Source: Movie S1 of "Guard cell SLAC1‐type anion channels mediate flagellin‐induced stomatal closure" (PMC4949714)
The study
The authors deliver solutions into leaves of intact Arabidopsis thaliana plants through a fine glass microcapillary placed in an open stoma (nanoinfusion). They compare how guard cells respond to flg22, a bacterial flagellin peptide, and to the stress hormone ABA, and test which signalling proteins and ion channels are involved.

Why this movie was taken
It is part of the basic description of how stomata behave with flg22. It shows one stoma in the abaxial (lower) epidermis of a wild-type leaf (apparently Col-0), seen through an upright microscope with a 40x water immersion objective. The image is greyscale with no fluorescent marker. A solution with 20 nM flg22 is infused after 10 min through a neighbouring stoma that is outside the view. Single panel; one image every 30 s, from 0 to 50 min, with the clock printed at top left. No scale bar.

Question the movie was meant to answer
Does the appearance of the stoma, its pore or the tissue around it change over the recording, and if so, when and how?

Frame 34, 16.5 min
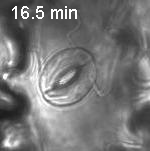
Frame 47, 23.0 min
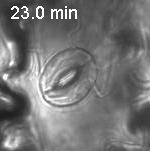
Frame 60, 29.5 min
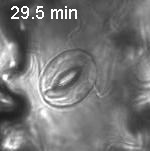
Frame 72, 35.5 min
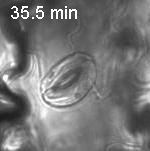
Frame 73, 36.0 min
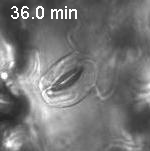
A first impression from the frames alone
Late, accelerating closure: about 17 min of no visible narrowing, a slow creep, then most of the loss in about 3 min. Seen: the pore is still open at 24 to 27 min, slightly smaller at 29.5 min, about half at 32 to 32.5 min and a thin slit at 34 min. Flooding was immediate at 10 min, so bulk delivery and closure are far apart in time. Inference: this could be a threshold or positive feedback in anion and K+ efflux. It could also be a mechanical threshold, where turgor falls unseen during the lag until neighbour pressure dominates, or slow peptide penetration at a low 20 nM dose. The movie gives the kinetics but not the cause.

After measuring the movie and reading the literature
Stomatal pore waits 17-19 minutes, then closes
In the one stoma filmed, the pore stays nearly unchanged for about 17 to 19 minutes after a bacterial peptide is infused and then loses about half its measured width within roughly three minutes, which is the lag and closing speed the authors themselves report.

The observation is real, in one stoma of one. Once the leaf clears at 10 min, the pore stays close to 1.95 µm wide while the tissue is already flooded. On all 15 measured lines across it, narrowing sets in abruptly at 27.3-29.4 min, 17-19 min after infusion; smooth closure from the moment of infusion, whether straight or curved, fits worse every time. Central width then falls from 1.82 µm at 29 min to 1.00 µm at 32 min, with a peak measured speed of 0.22-0.25 µm/min on all lines. The guard-cell pair narrows over the same minutes.

Two parts of the claim are weaker. The slow creep appears on 12 of 15 pore lines and reverses on three, and mock-infused stomata drift similarly by eye; only the outer outline shows a clear early creep. And blur prevents slits from reading below about 0.75-1.05 µm, so the width at 32 min is an upper bound and full closure is not timed. The jump at frame 73 is refocusing or repositioning.

The paper reports the kinetics itself: a lag of 17 ± 1 min and a maximal velocity of 0.24 µm/min in 13 stomata, citing this movie, with the delayed curve in Fig. 1c. Most of the controls the first reader asked for are there. Control solution, the slac1 slah3 double mutant and the FLS2-lacking accession keep pores open; ost1-2 closes only slightly; ABA shortens the lag to 7 min at the same speed.

The cause is not tested by the movie, which has no voltage, calcium, turgor or tracer record. The comparisons favour a signalling delay upstream of anion channels. ABA and flg22 share method and pore mechanics but differ by 10 min in lag, and ABA by iontophoresis acts after 1.4 min. Mesophyll answers 20 nM flg22 within about 4 min, so perception can be quick, although those were bathed mesophyll cells, not guard cells. Slow peptide arrival and a mechanical contribution are therefore unlikely as main causes but not excluded. Positive feedback is possible; in ABA responses calcium signals speed closure, but nothing here requires it.

The result is confirmed but ordinary: a representative trace of the paper's own kinetics. Two side notes are not claims: the upper guard cell thins more than the lower, and the comparison curve in Fig. 7a resembles the ABA rather than the flg22 curve of Fig. 5b.

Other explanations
1. Mechanical threshold (turgor falls unseen until neighbours push in): about 0.10 as main cause. For: pair width does not shrink before about 27 min. Against: the same method with ABA starts at 7 min at equal speed, and at 1.4 min by iontophoresis. It may add to the shape.
2. Slow peptide arrival or low dose: about 0.10. Against: tissue clears at once at frame 21; the authors state FLS2 saturates near 10 nM; mesophyll responds to 20 nM within about 4 min, though in a bath. Not excluded: 10 µM flg22 in the transpiration stream took up to about 20 min, which includes transport. No tracer.
3. Positive feedback or an all-or-none switch: compatible, not needed and not tested. The measured peak speed equals the paper's mean, but is a lower bound because of the optical floor. In ABA responses, stomata with calcium signals close faster. No flg22 test was found.
4. Infusion or mechanical artefact: under 0.05; mock and mutant stomata stay open.
5. Focus or drift: excluded as the cause of the 29-33 min fall, where there is no step and pore and pair widths agree. It explains the frame 73 jump and perhaps part of the creep.

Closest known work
Nearest: PMC4949714 (source; opened), the same stoma, with the same lag and maximal speed in 13 stomata. Nothing is left as new except this stoma's own trace.
PMC6771588 (passages opened): ABA in intact leaves, lag 1.44 min, speed 0.28 µm/min, initiation and acceleration phases with calcium signals. Same two-phase shape; different stimulus, shorter lag.
PMC6472101 (passages opened): 10 µM flg22 in the transpiration stream lowers conductance within 20 min. Same delayed response; whole leaf, different dose and route.
PMC12241493 (passages opened): calcium transients in guard cells after 500 nM flg22; no aperture kinetics read there.
Thor & Peiter 2014 was seen only as a reference and was not opened.

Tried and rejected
Fixed-threshold slit width and steepest-gradient edges were distorted by brightness changes and edge jumps; local half-maximum width replaced them and was checked on synthetic slits. The upper pore edge alone seemed to move from infusion on, but the lower edge moved the same way, so it is mostly drift. Straight-line and quadratic closure from infusion were fitted and lost on 15 of 15 lines. Closure after 36 min was not fitted because of the refocus step. Searches for flg22 kinetics, guard-cell calcium, turgor mechanics and sister-cell asymmetry gave no closer match.

